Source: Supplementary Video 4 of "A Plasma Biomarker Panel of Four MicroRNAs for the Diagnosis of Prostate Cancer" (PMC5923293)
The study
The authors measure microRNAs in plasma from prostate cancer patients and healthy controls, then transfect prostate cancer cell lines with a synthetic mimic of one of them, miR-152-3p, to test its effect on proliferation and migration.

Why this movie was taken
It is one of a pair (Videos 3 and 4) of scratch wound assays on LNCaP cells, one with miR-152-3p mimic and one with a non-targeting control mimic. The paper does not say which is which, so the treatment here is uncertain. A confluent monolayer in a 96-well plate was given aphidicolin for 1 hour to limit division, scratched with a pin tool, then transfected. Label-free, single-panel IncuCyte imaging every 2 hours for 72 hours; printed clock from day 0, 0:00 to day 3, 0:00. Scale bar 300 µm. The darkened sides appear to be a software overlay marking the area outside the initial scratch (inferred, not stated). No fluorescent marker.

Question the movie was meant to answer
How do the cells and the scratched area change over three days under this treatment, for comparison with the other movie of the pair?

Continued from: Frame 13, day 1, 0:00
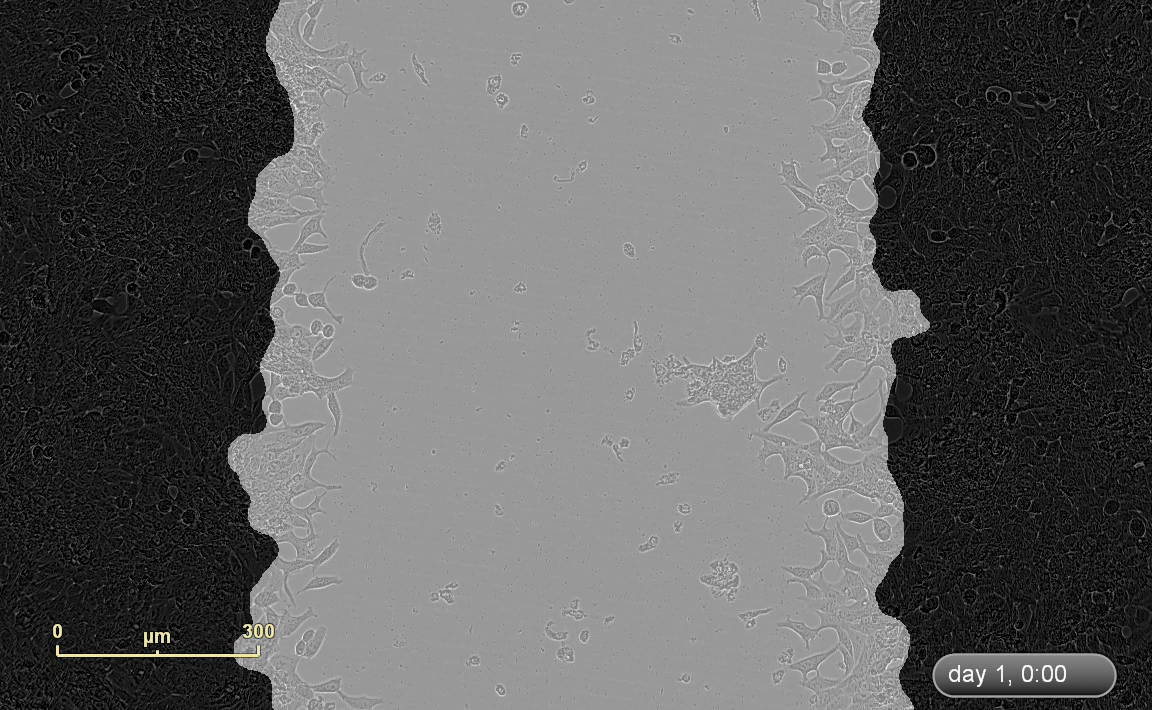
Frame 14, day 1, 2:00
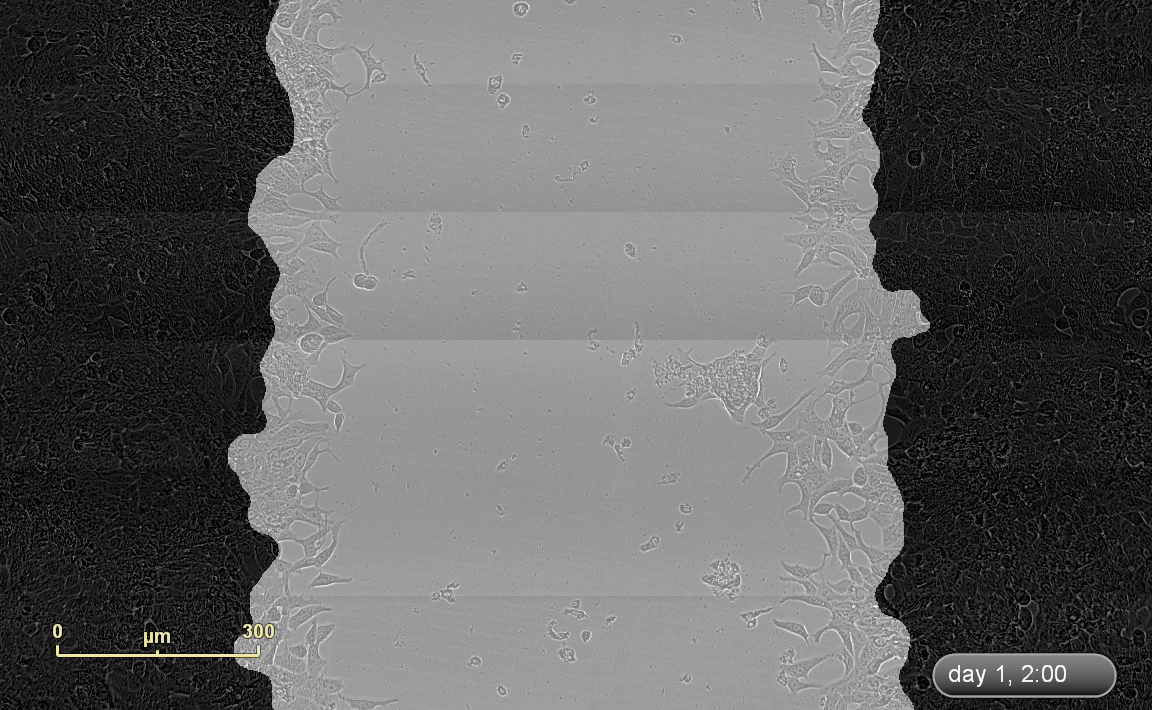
The probable divisions of two hours ago are now largely resolving into spread cells. Near both margins, several refractile pairs have given way to flattened or elongated cells at about the same sites, as expected when daughters rebuild adhesions after cytokinesis. This supports division over detachment, though it is not proof for each pair. The isolated spindle cell's daughters are the exception: still compact after six hours, they may be poorly attached or not true daughters.

The clump keeps spreading, with a new process on its upper, gap-facing side and a spindle-shaped cell stretching out beyond its lower, gap-facing side. Toward the margin, its long middle process has gone and the side there has become smooth and taut, probably through retraction or contraction. Protrusions persist at that side's two corners: the upper one still reaches a small remnant beside a new thin process, and a short foot below meets a small cell cluster. That cluster also nearly touches an elongated margin cell, so bridging looks close but is unproven.

Beside it, a leader has extended a new process of roughly 70 µm downward into the gap. Other leaders gained at most about 25 µm.

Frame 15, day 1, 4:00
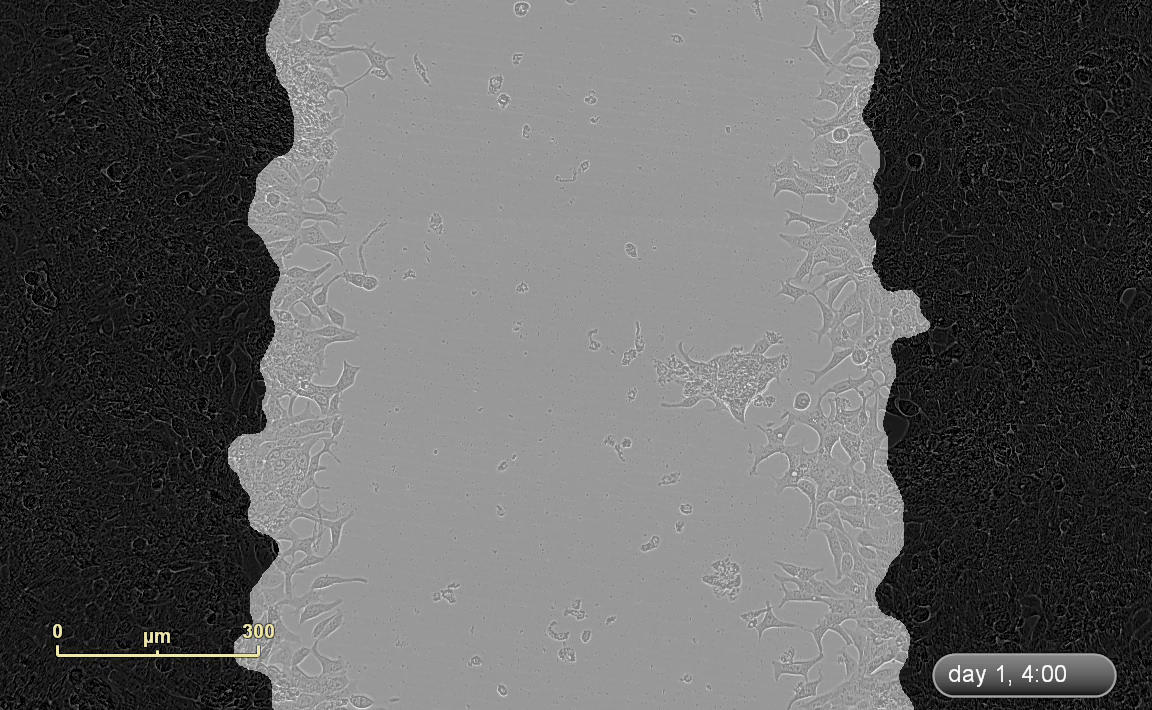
The clump is spreading toward the nearest margin, while the elongated margin cell that looked closest to bridging the two has probably withdrawn. The clump's taut, smooth margin-facing side has flattened into lobes about 30 µm further out, reaching a small remnant that has barely moved. Its last retraction was therefore temporary, and new lamellae and adhesions probably now outweigh contractile tension there. Its upper gap-facing process has lengthened too.

Where the elongated cell lay, a single large, smooth, round cell about 25 µm across now sits. Mitotic rounding would dismantle adhesions this way, although retraction or detachment is possible; two daughters would settle it. Other rounded cells along that margin may also be dividing.

The neighbouring leader's long downward process has shortened slightly and the cell has branched toward the clump, so it is probing rather than advancing. Opposite, one cell gained about 20 µm. The former spindle cell's pair looks somewhat less round, perhaps beginning to re-spread. The gap remains mostly open.

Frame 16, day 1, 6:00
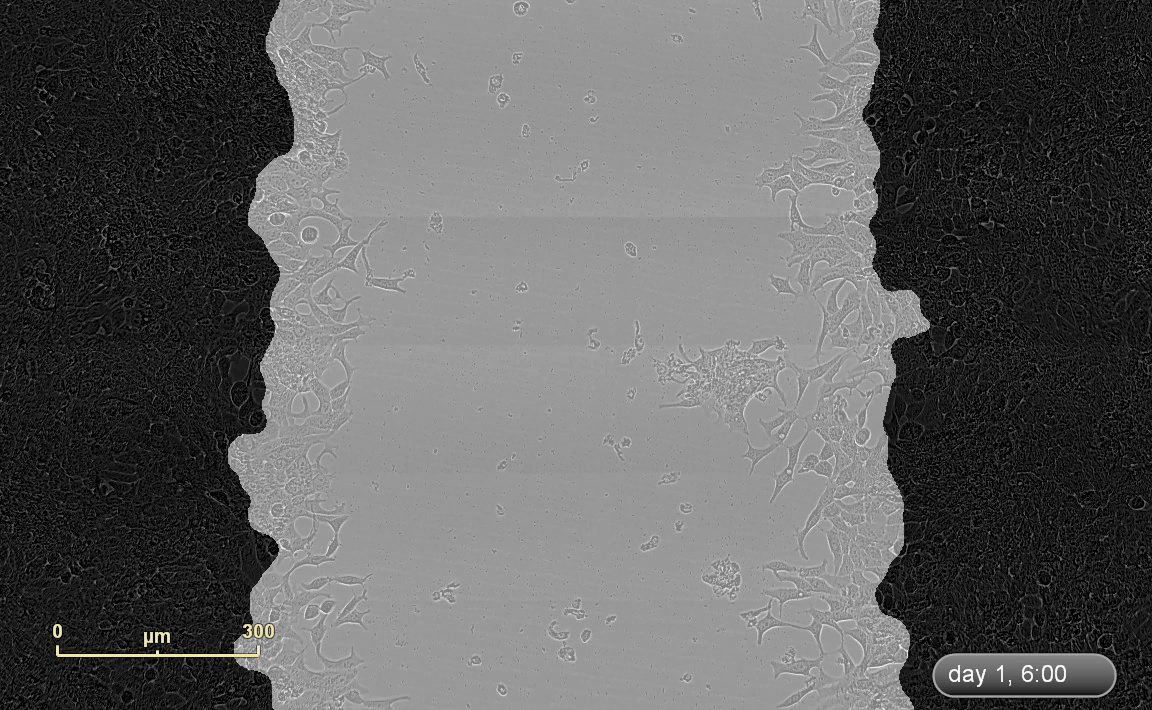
The former spindle cell's compact pair has finally re-spread, about ten hours after it rounded. An elongated, forked body now reaches roughly 50 µm further into the gap, while thin processes behind it touch the sheet. This answers my doubt about poor attachment and supports division, although only one cell body is clear; the second may lie along the old strand.

On the clump's side, the large round cell is gone and spread, spindle-shaped cells meet near its site. This favours rounding and re-adhesion over loss, but two daughters cannot be singled out. The clump has broadened downward and drawn out a curved process toward the margin, whose cells now come within roughly 10 to 15 µm, so bridging is close again.

Cohesion is loosening elsewhere: one cell on each margin now stands apart, probably after its rear links gave way. Higher on the clump's side, joined leaders gained about 20 µm while a neighbour closed an arch below them. Opposite, a new large, round cell is probably already in mitosis: two parallel dark bars across its middle look like chromosome sets parting in anaphase, although without a DNA marker this stays an inference.

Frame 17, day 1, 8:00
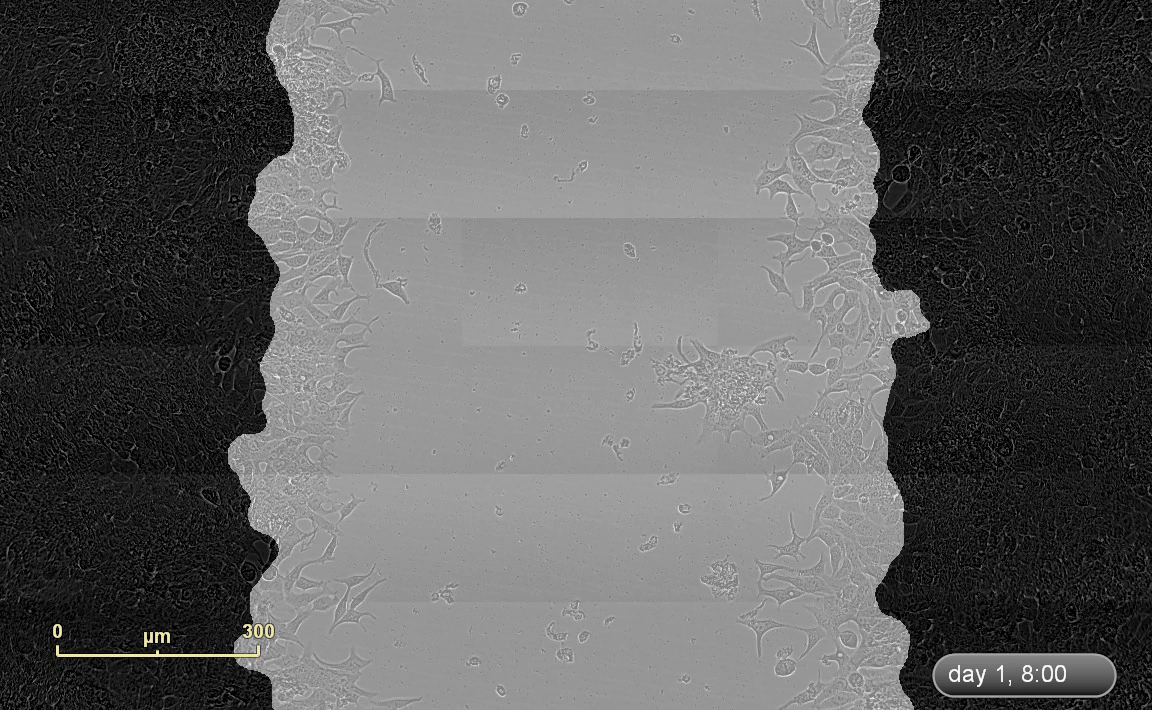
The clump now appears to have joined the margin. From its lower side a tapering arm reaches a spread margin cell across the last 10 to 15 µm, and a stretched cell on its upper side points toward the same sheet. If real junctions follow, probably through cadherins, the sheet gains a forward island without having to migrate that distance itself. The clump's downward broadening has become a thin, many-pointed lamella, and new processes extend upward. The smaller clump below stays compact, so spreading is not shared by all remnants.

Opposite, the large round cell with the paired dark bars has been replaced by spread cells, consistent with completed mitosis, though I cannot single out daughters. The descendant of the former spindle cell has become triangular and still trails the old curved strand, while the sheet cell behind it has drawn back, so it stands free of its sheet. No clear second daughter is visible beside it. A new tightly apposed round pair at the clump-side margin suggests cytokinesis.

The detached cell higher on the opposite side moved about 30 µm, mostly along the edge. Most leaders barely advanced.

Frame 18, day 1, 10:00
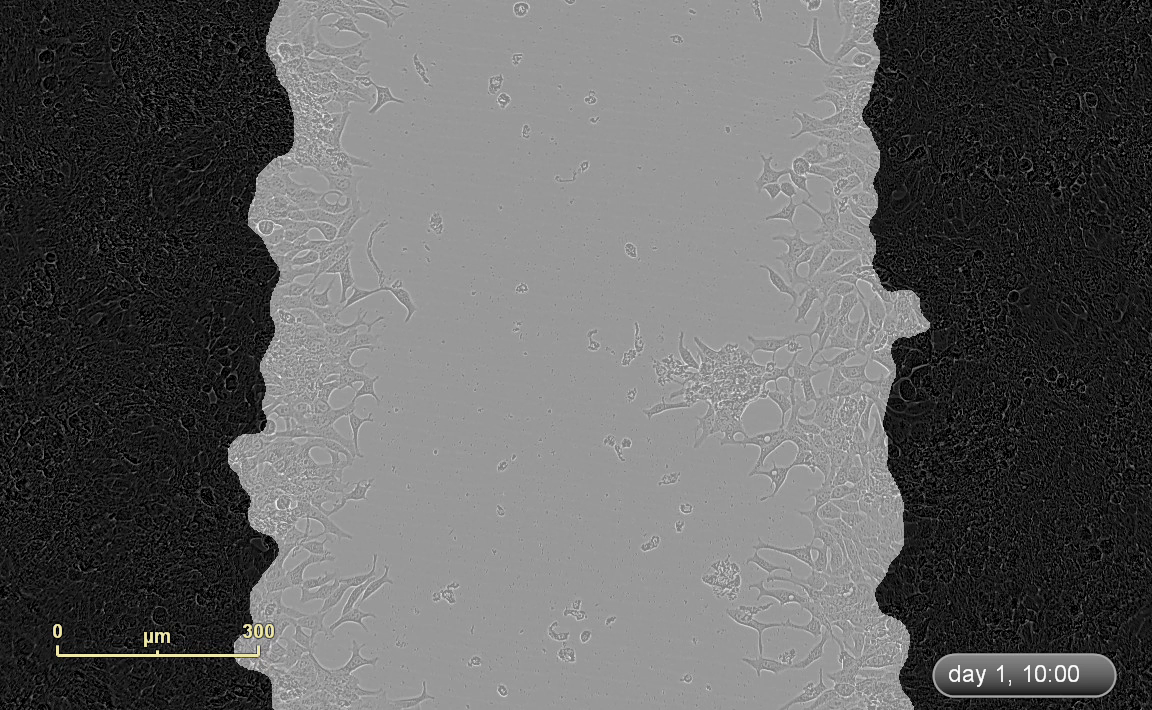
The clump is now tied into the sheet at several points, which strengthens the view that it has become a forward island. Margin cells that lay in a compact chain beside it have spread and now reach its upper flank, while the earlier lower arm persists. Together they enclose a smooth, rounded opening about 60 µm wide, the shape expected if contractile actomyosin pulls around a continuous multicellular rim. Two distinct spindle-shaped cells now project from its gap-facing side, perhaps starting to leave, but both still touch it.

Division probably continues: the tightly apposed round pair lower on this margin has given way to spread cells. Higher up, two small neighbouring cells occupy a former single cell's place, and another cell has rounded.

Opposite, the former spindle cell's triangular descendant advanced about 20 µm, and a sheet cell has extended to meet its rear, restoring contact. Several leaders on both margins gained roughly 20 to 35 µm, but most of the gap remains open.

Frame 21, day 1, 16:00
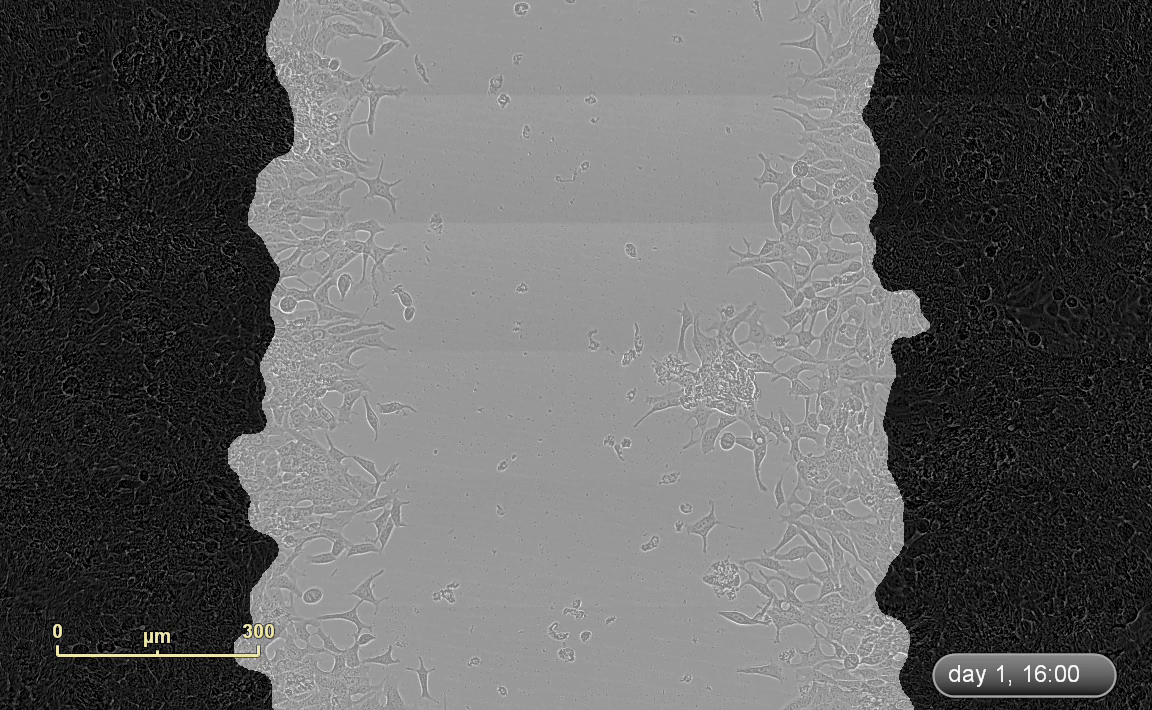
The wound response is shifting toward individual escape, with weakly held leaders breaking from the sheet. Low on the clump's side, a margin cell detached, crossed roughly 35 µm of open substrate within two hours and became star-shaped, well ahead of its neighbours. It outpaced the sheet, whose leaders mostly gained about 20 to 45 µm over six hours. Opposite, the former spindle cell's triangular descendant lost its rear link, so its restored contact was temporary. It stalled and now bears a small round body at its tip, perhaps a dividing daughter or a rounded neighbour. Two spindle cells also separated further down that margin.

Division also reaches the front. A spread cell just below the clump became a round doublet at 12:00; by 14:00 two cells lay apart, joined by a thin tether, with the bright inclusion of the original cell in only one of them.

The clump remains tied to the sheet above and below, but the enclosed opening first enlarged and its rim rearranged, suggesting tension exceeds sealing there. A large, smooth round cell, probably mitotic, now sits in the lower bridge. Gap-facing cells drew out longer upward processes without leaving. The smaller clump stays compact, though sheet cells have nearly or actually reached it.

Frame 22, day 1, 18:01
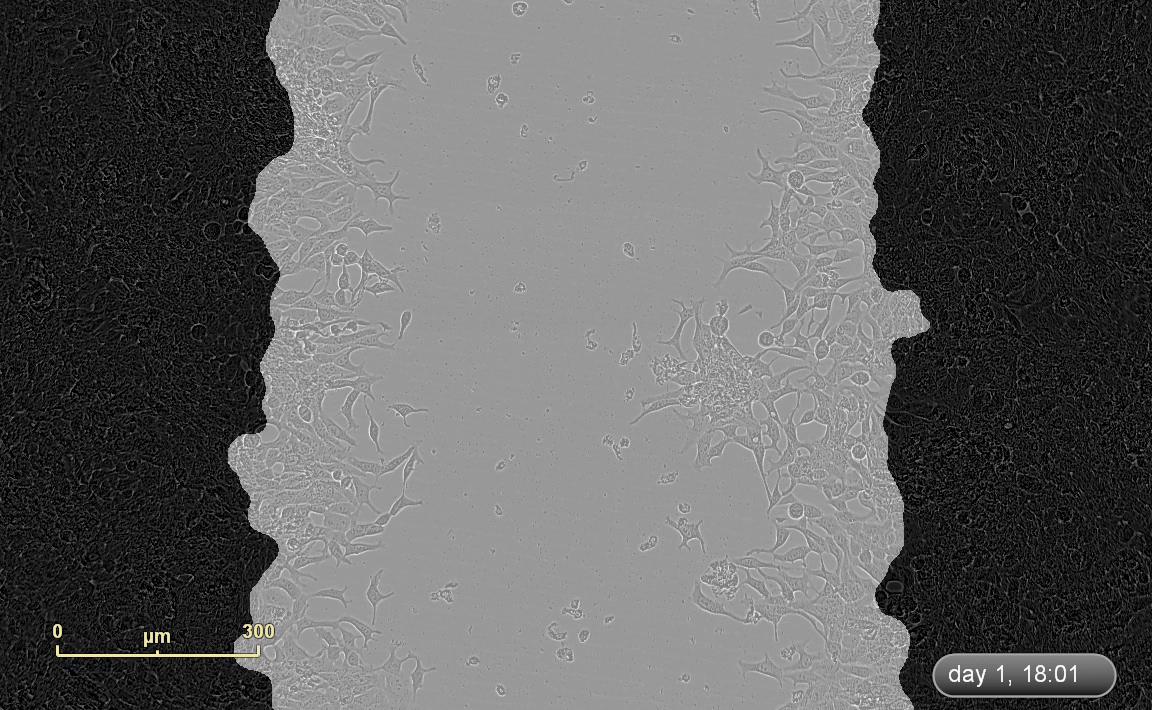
Weakly held cells continue to lead, but contact and detachment remain reversible. The star-shaped escapee on the clump's side moved about 25 µm further into the gap and is still alone. Opposite, the former spindle cell's descendant and the round body at its tip no longer form a pair. One teardrop-shaped cell with a trailing process remains near the round body's site, while its partner may have rejoined the sheet, where a flattened cell now lies. This favours two separate cells, though their sisterhood is unproven. Nearby leaders mostly gained about 10 to 25 µm.

The large round cell in the clump's lower bridge has given way to spread cells, consistent with completed division. New rounded cells on the clump's upper flank and within both margins suggest that mitosis continues. Below the bridge, one cell has lengthened its process by roughly 30 µm, almost reaching the sheet. A flattened cell now curves around the smaller clump's gap-facing side, probably a margin cell enveloping it, though spreading from the clump itself is possible.

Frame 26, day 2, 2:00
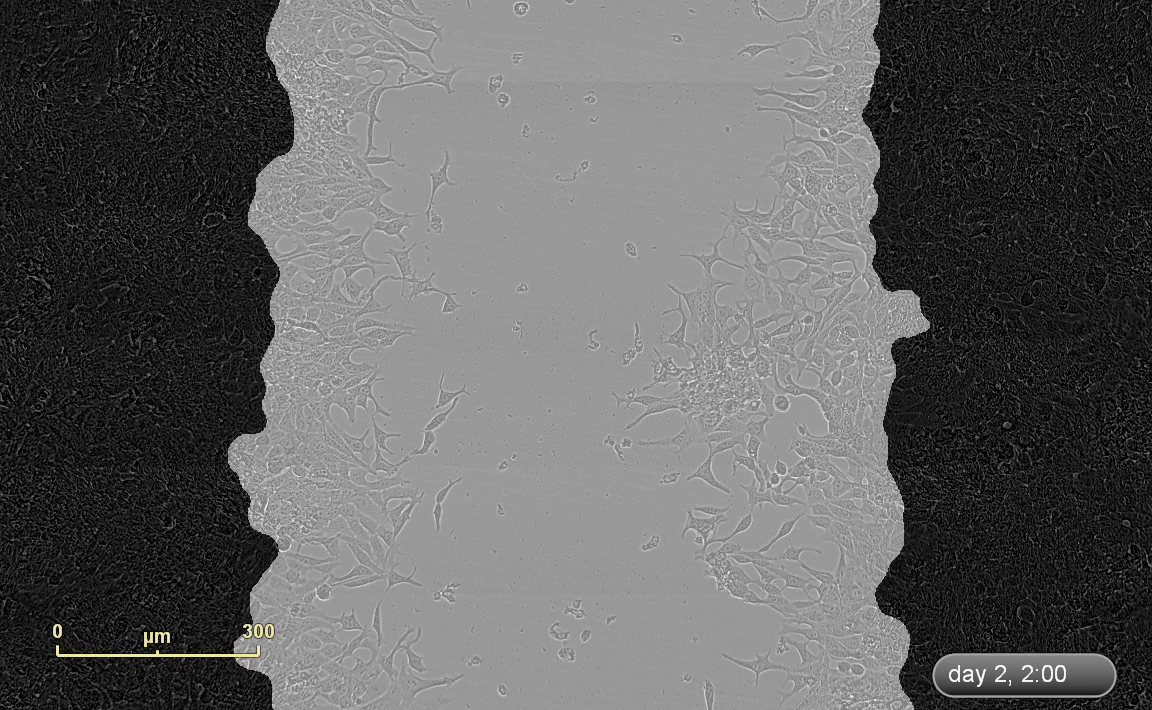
The two fronts are closing in through three routes: cells that break away, division at the leading edge, and capture of islands by the sheet. Opposite the clump, several separated cells now lie about 50 µm deeper, and an elongated cell higher up has just left its sheet. The narrowest distance, from these cells to the clump's processes, has fallen from roughly 310 to 225 µm.

A breakaway cell lower down became a tight round doublet, then two elongated cells end to end within two hours. This is among the clearest signs yet of division, here of a cell already in the gap. A doublet at that sheet's edge and another above the clump also re-spread.

The star-shaped escapee first crept roughly 30 µm deeper and picked up a small round remnant, then within the last two hours drew back about 50 µm as sheet cells came out to meet it. It now lies among them, so its lead was temporary. The smaller clump has loosened and merged into the margin, so it is not an inert remnant. Cells have filled in above the large clump, but rounded openings behind both islands suggest tension still outpaces sealing there.

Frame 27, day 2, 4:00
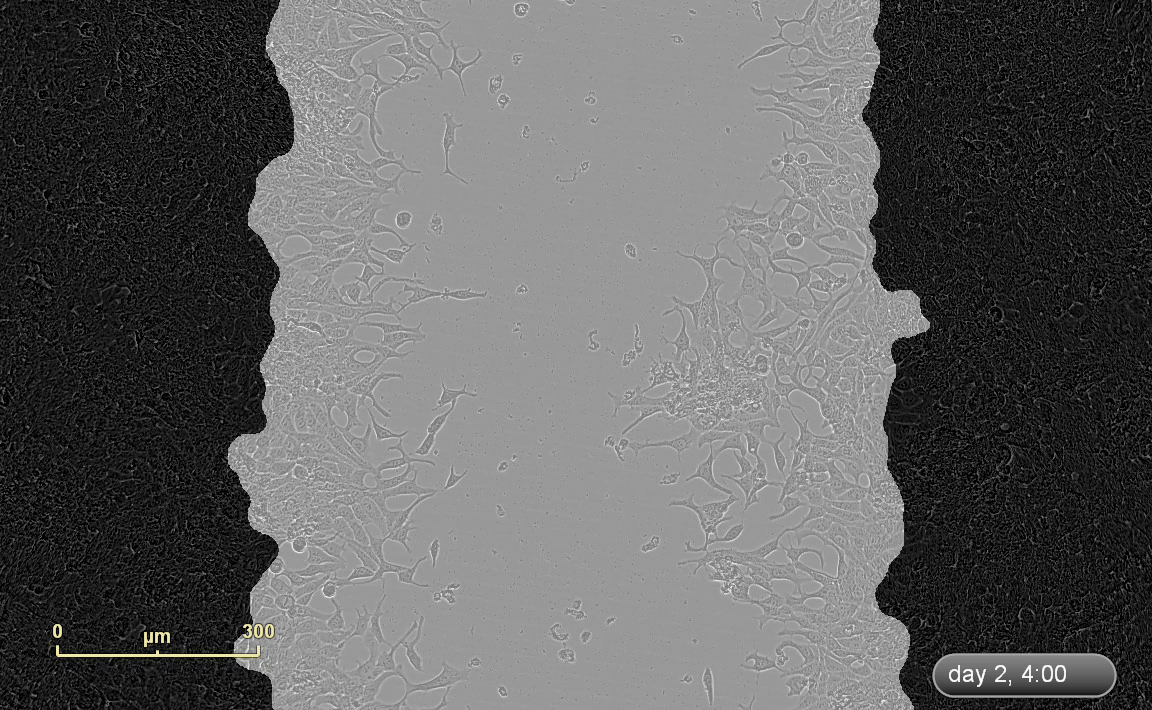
The cell that divided inside the gap has now dispersed: its two end-to-end daughters lie roughly 115 µm apart, up from about 40 µm, one nearer its sheet-side neighbours and one further down the margin. Independent migration of both strengthens the division reading, and shows that proliferation in open space can feed spreading. The motion runs mostly along the wound, as does the roughly 50 µm shift of the elongated escapee higher up, so guidance across the gap remains weak.

Nearby, one leader now extends as two elongated cells in a chain, its tip about 40 µm further out. A spread edge cell has become large, smooth and round, probably entering mitosis.

Behind the large clump, the round cells have given way to spread cells and the opening has narrowed, so sealing is now gaining there, contrary to my last note. Below, rounded openings persist, while a cell beside the smaller clump has extended about 30 µm. Another leader retracted, so advance stays uneven.

